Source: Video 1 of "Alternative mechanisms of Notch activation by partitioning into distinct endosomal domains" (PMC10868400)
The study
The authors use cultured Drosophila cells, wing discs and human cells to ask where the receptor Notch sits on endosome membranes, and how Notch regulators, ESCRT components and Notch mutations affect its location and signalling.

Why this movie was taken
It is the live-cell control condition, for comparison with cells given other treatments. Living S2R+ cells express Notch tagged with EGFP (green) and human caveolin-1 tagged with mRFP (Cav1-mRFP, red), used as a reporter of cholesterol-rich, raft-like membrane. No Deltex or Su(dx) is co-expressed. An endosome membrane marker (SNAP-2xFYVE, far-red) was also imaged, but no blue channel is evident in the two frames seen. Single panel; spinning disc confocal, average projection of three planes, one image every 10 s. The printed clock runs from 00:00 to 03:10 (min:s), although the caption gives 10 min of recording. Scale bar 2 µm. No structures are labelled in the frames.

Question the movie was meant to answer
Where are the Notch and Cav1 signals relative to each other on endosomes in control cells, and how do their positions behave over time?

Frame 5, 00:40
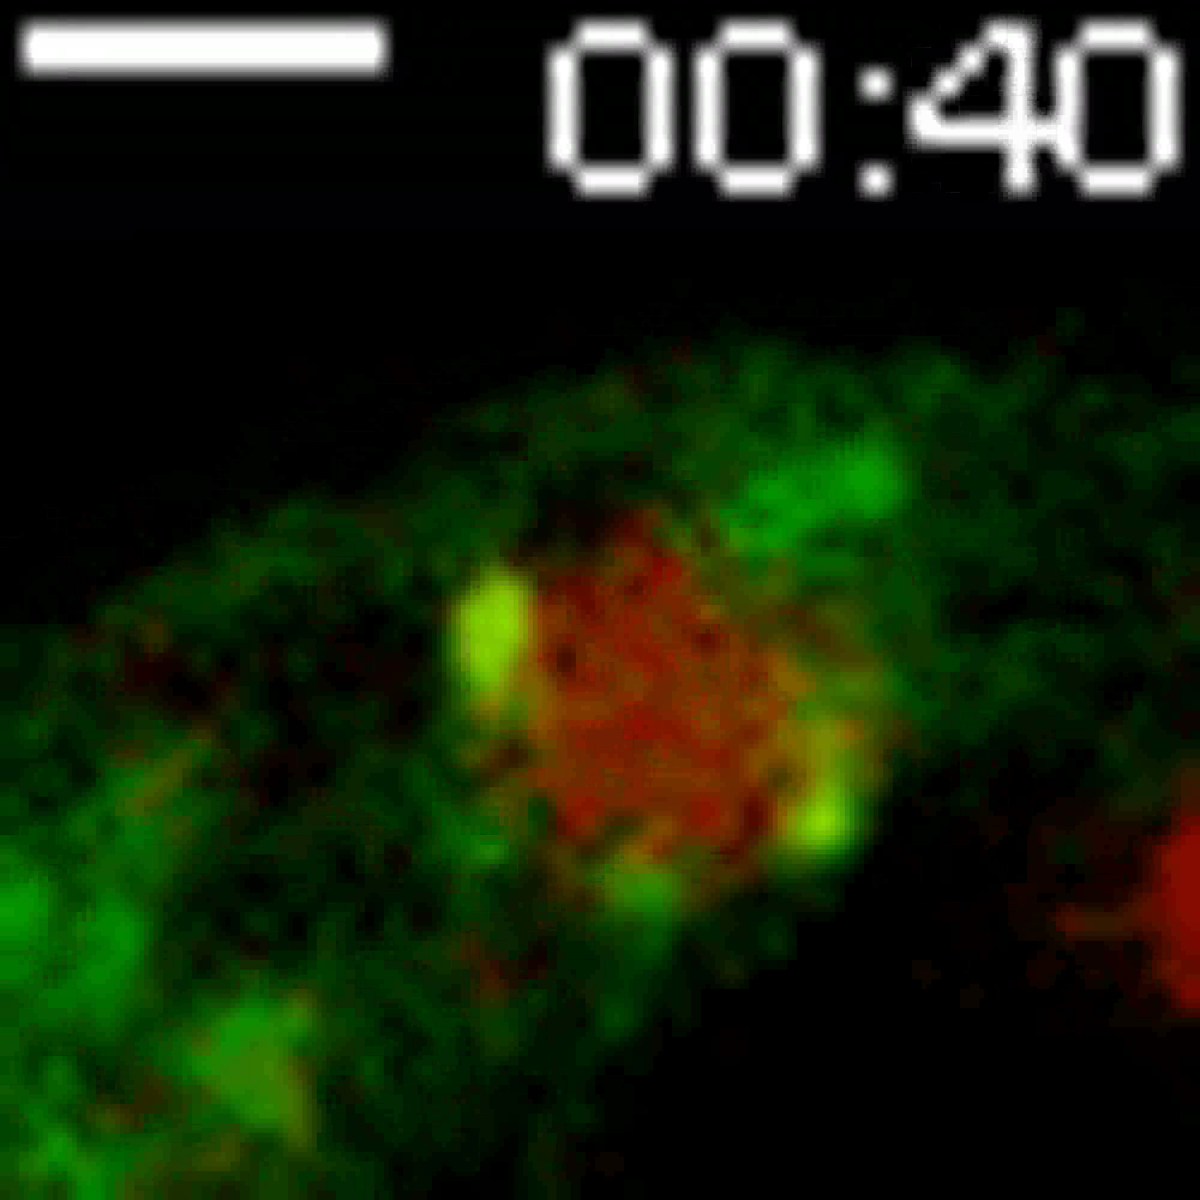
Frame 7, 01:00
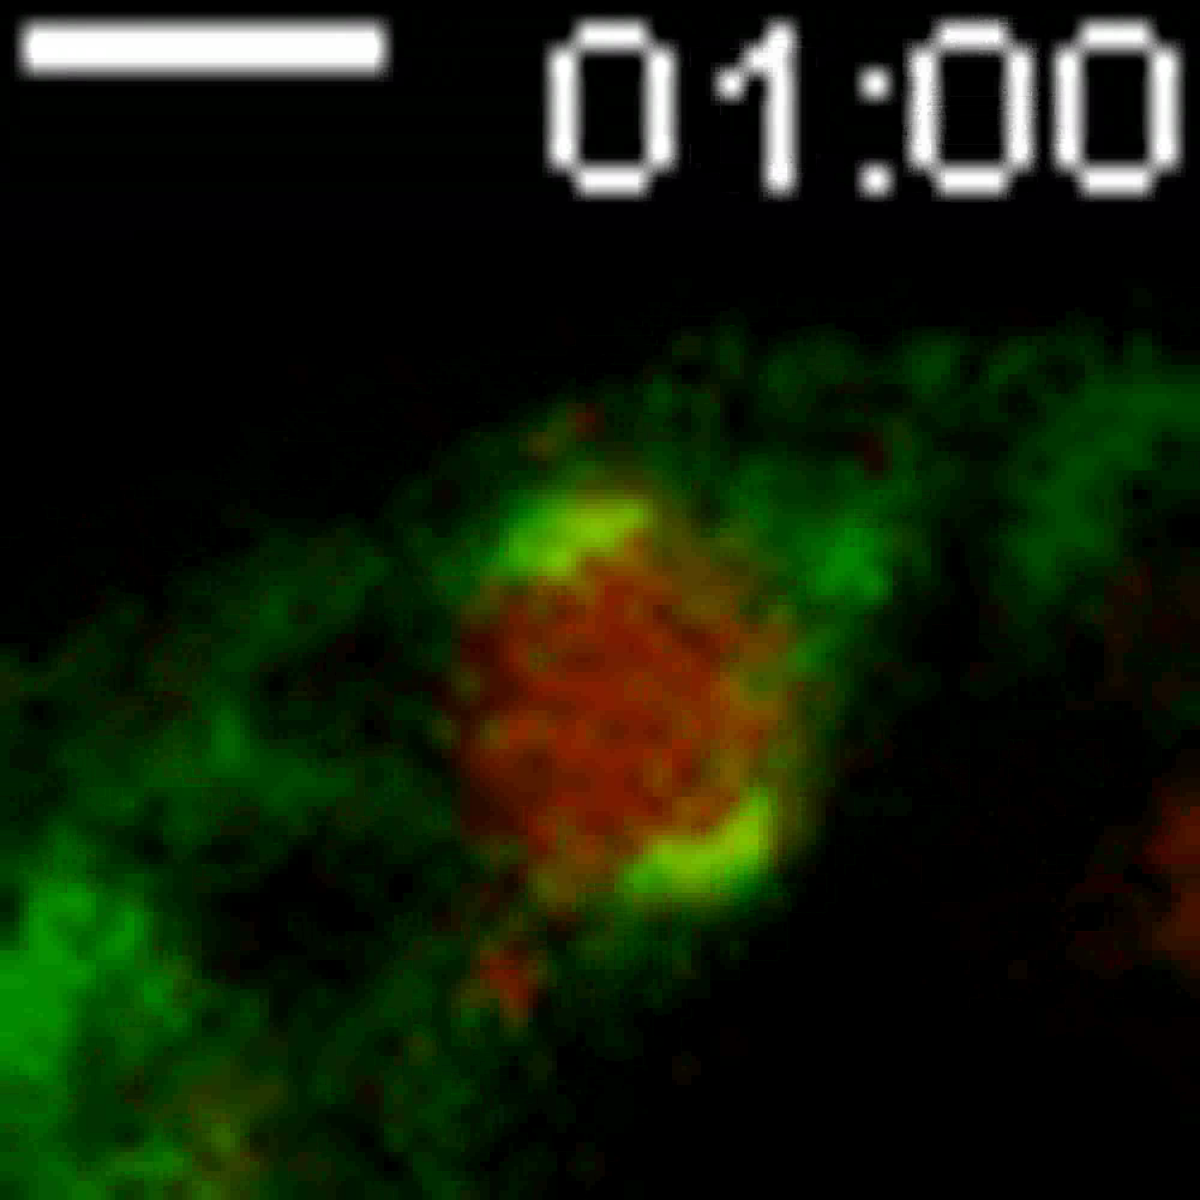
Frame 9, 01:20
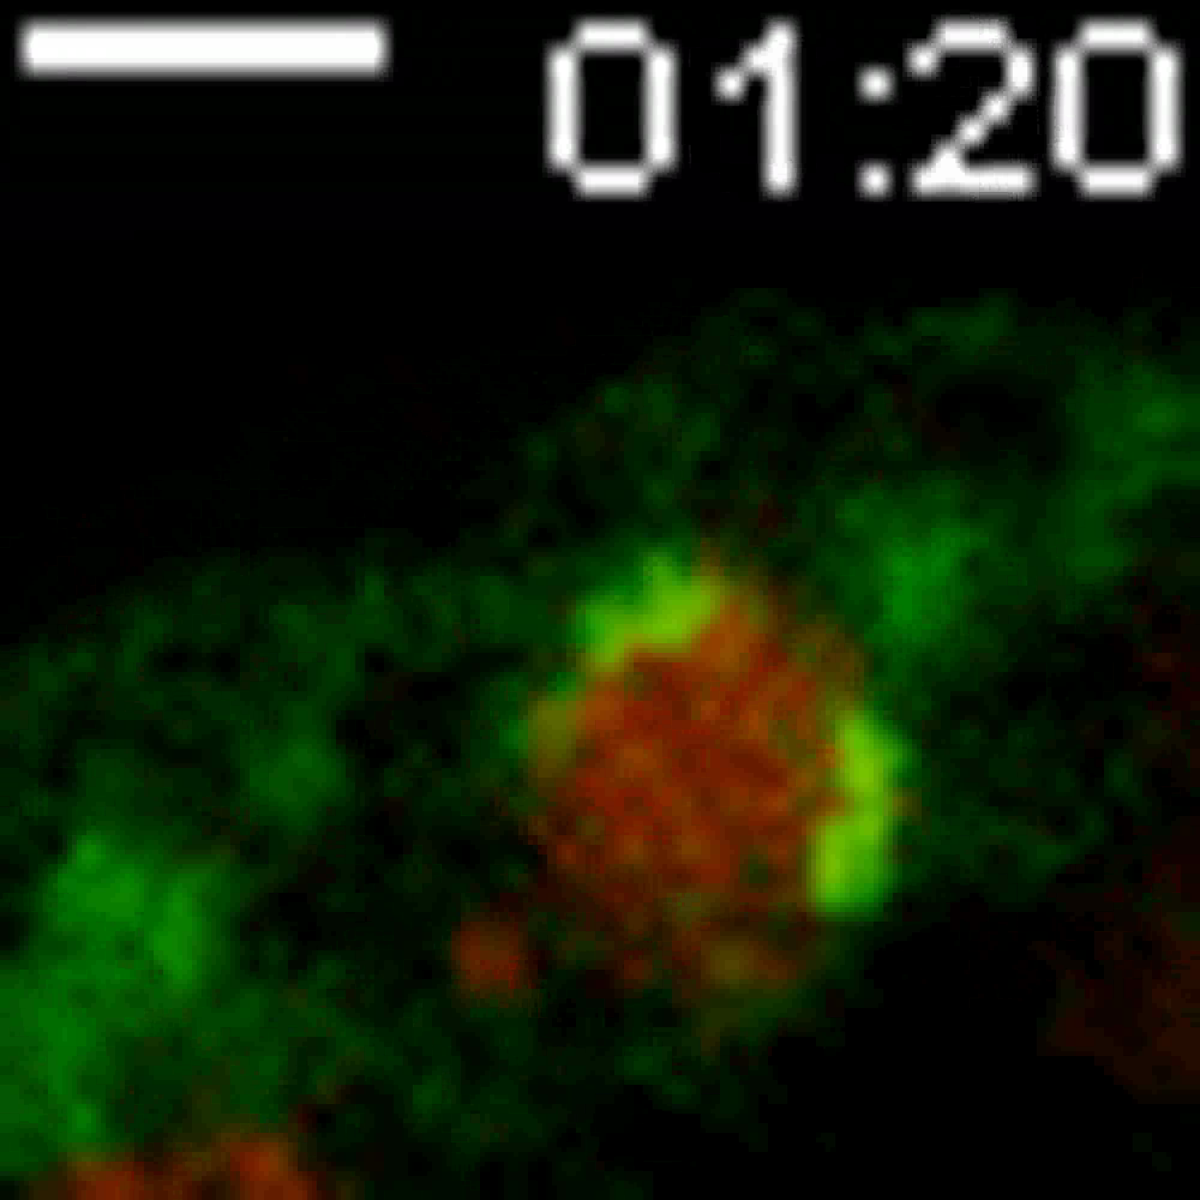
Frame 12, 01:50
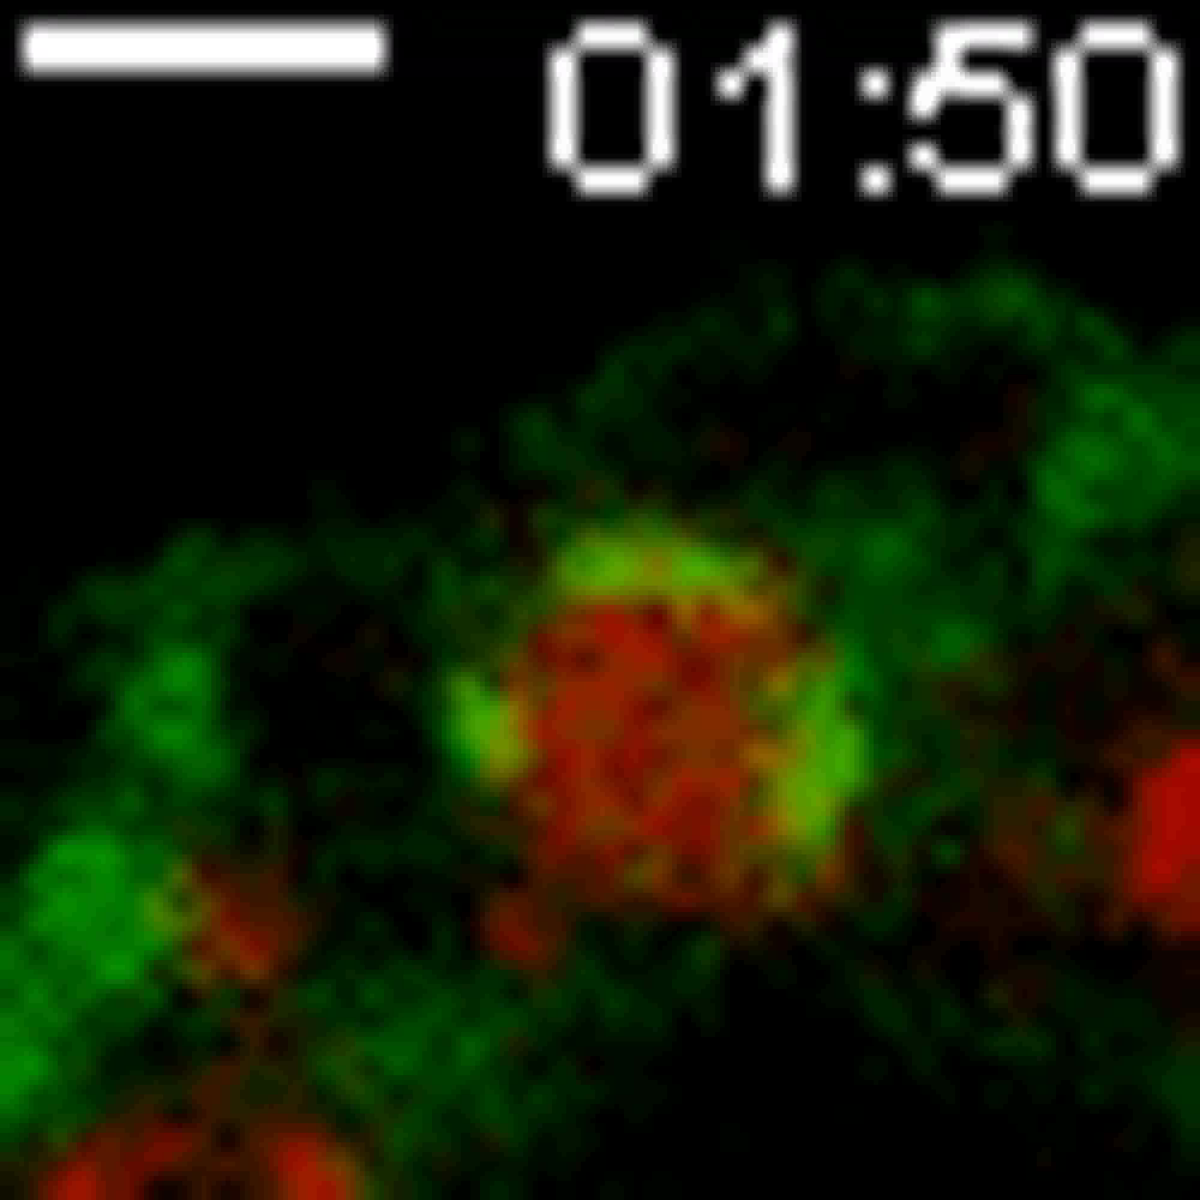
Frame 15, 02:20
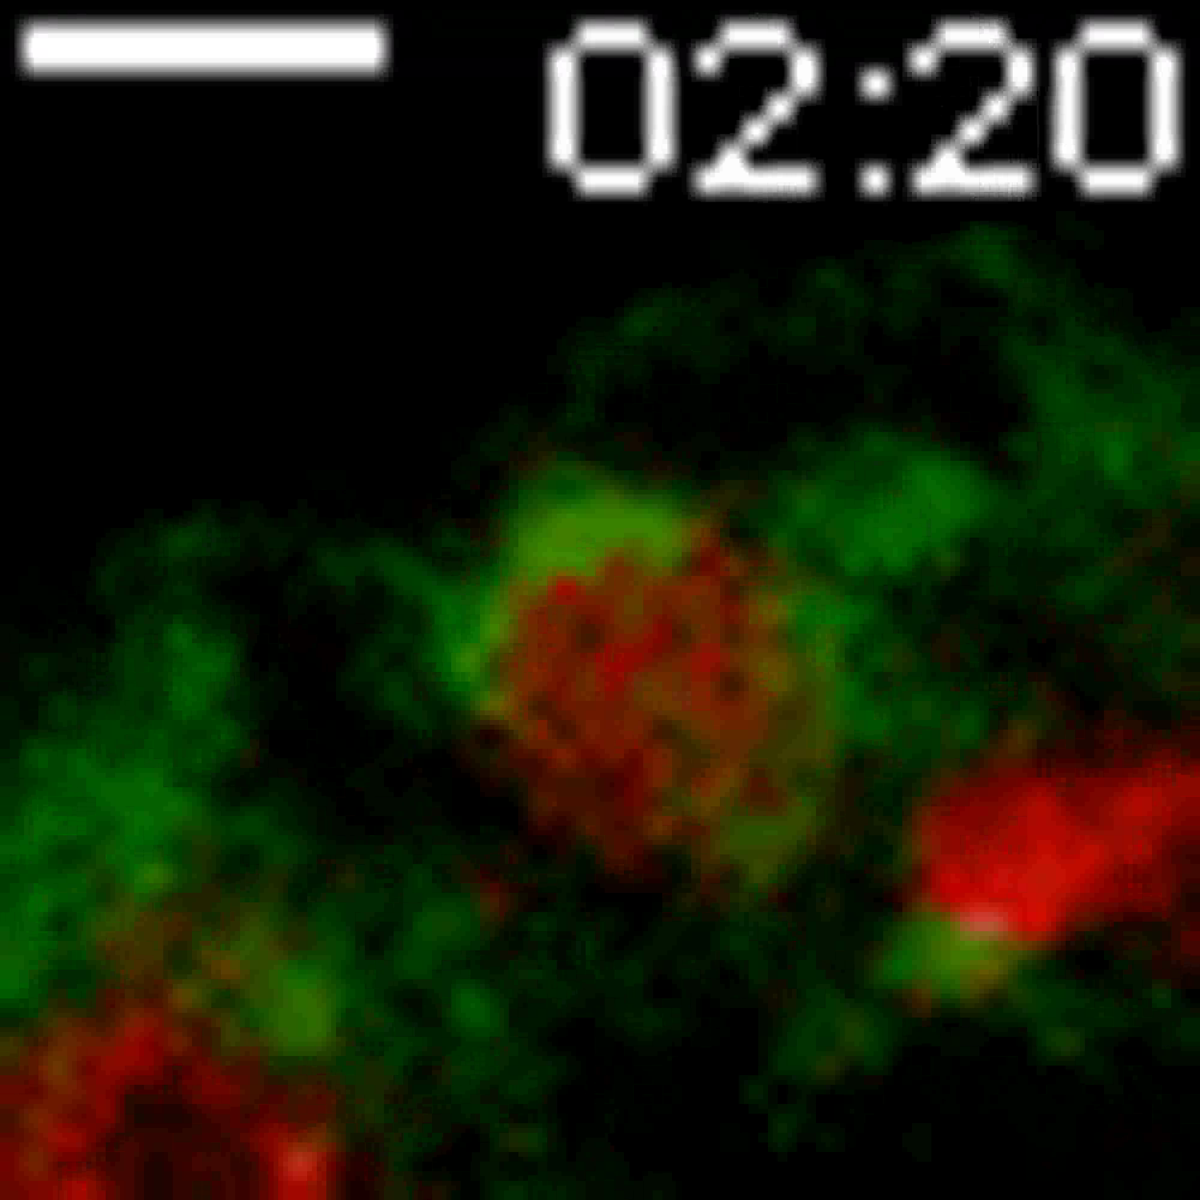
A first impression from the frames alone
Notch domains become straight bars and the Cav1 body looks flattened beneath them. Seen: at 01:10-01:30 the two Notch domains are short, nearly straight, sharp-ended bars rather than arcs of a circle. The Cav1 body has a flat facet under each, clearest at 01:30 when it looks squared off. By 01:40-01:50 the bars are shorter or curved again. Established: liquid-ordered or protein-dense domains can differ from surrounding membrane in stiffness and curvature, and endosomes can carry flat clathrin/Hrs coats that concentrate cargo before ESCRT sorting. Inference: Notch may be held on a stiff, coated or phase-separated plaque that locally flattens the limiting membrane, which would also explain why it travels without dispersing. The domain at the cell edge could be pressed flat against the plasma membrane, but the other flat domain does not lie at that edge. My notes described the domains as crescents and missed this.

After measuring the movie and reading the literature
Notch bars look straight; flattened endosome not shown
In one cultured fly cell, two Notch patches on one endosome looked straighter for about 30 seconds, but the flat edge seen beneath them also appears when blurred patches on a round endosome are simulated, so flattening of the membrane is not shown.

The deciding test could not be run: the membrane channel is not in this movie. Everything here concerns one endosome with two Notch patches, measured eight times in four frames.

The claim is that the patches become straight bars at 01:10-01:40, that the Cav1 body is flattened beneath them, and, by inference, that a stiff coated or raft-like plaque flattens the membrane.

The bars can be seen, but the bow expected of them is under two original pixels. Their ridges averaged 0.38 per µm, or 0.43 on re-measurement. Two of eight were flat, both the upper patch in frames 8-9; at 01:30, the frame called clearest, both patches were mildly convex. Simulated fully flat patches failed to match in 8 of 8 settings, while blurred curved patches matched in 5 of 8. The 3 failures used sharper blur and leave room for partial flattening. So does one comparison over time: selected bright patches were less curved in this window than in other frames (0.43 versus 1.05), although all segmented patches gave no clear difference (p = 0.17).

The flattened body is a poor measure of shape. The colour boundary is flat on average here (-0.01 per µm), but nearly so in other frames (0.17), and simulated curved patches over a red lumen give the same result in 7 of 8 settings. In the red channel Cav1 continues under the bars, and in 4 of 4 frames the red outline is more convex there; across the movie this held in 15 of 20 frames, with 4 against. That outline is not the membrane either: the FYVE ring lies outside it at time zero, and Cav1 is largely luminal in control cells.

The plaque idea is untested for stiffness and coat proteins. The coat version fits poorly, since the paper places Notch with clathrin/ESCRT-0 when Deltex is expressed, apart from Cav1, whereas here Notch lies with Cav1. Other movies do not settle it: straight-looking in Video 2, rim-following in Video 4, too few in Video 5, one endosome each.

The paper reports no flattening in the passages and figures examined. I put an overlay and resolution effect at about 70%, real partial flattening from any ordinary cause at about 20%, and a patch-driven one at 10% or less. Single far-red planes would decide.

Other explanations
1. Real, brief, partial flattening of the limiting membrane, from movement, tension or contact (about 20%). For: 0.43 versus 1.05 outside the window among selected domains and 3 of 8 curved nulls rejected; the upper domain went 0.28, -0.39, -0.10, 0.43, 0.80 in frames 7-11 as the centroid moved about 0.4 µm between frames 8 and 9. Against: p = 0.17 using all segmented domains; fully flat bars are rejected in 8 of 8 settings; one endosome; no membrane channel.
2. Stiff raft-like Notch/Cav1 patch (about 5%). For: the patches contain Cav1. Against: stiffness untested, and the patches are convex by 01:30-01:40.
3. Clathrin/Hrs-coated plaque (about 3%). For: flat coats on endosomes are established. Against: the paper places Notch with clathrin/ESCRT-0 under Dx, apart from Cav1; here there is no added Dx and Notch lies with Cav1. No coat marker imaged.
4. Pressing on the cell edge (about 2%). The dark region is 0.49-0.76 µm away in frames 7-8 and 0.64-1.39 µm in frames 9-10; contact not shown.
Pixel grid alone: both bars are oblique at 01:10, so it is not sufficient.

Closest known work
Nearest: PMC10868400 (source, opened): same endosome and domains; Notch with Cav1 in control cells, with clathrin/ESCRT-0 under Dx; cites flat endosomal clathrin coats (Raiborg; Raposo; Sachse, none opened). It makes no shape claim. What would be left as new is only flattening under a Cav1-positive Notch patch, which is not shown.
PMC13522860 (opened in part): review; flat clathrin lattices at the cell surface and bilayered clathrin coats on endosomes by electron microscopy; no live Notch or raft patch in the passages read.
PMC1851096 (opened in part): raft domains on limiting and internal membranes of late endosomes; consistent with luminal plus rim Cav1; the passages returned did not treat curvature.
PMC10776997, PMC5462540 (search results only, not opened): raft-like domains in the yeast vacuole.

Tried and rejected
The red outline as a membrane contour was rejected: it mixes luminal and rim Cav1, so neither its bulge at Notch (15 of 20 frames) nor its flattening (4 of 20) measures the membrane. The colour boundary was rejected as a shape measure because curved and flat simulations give overlapping values. A first curvature measure without controls was replaced by checks. A first run of the overlay test returned no output and was rerun smaller. Green bleed-through into red was rejected from the cytoplasmic cluster's ratio. V5 has too few measurements to use.

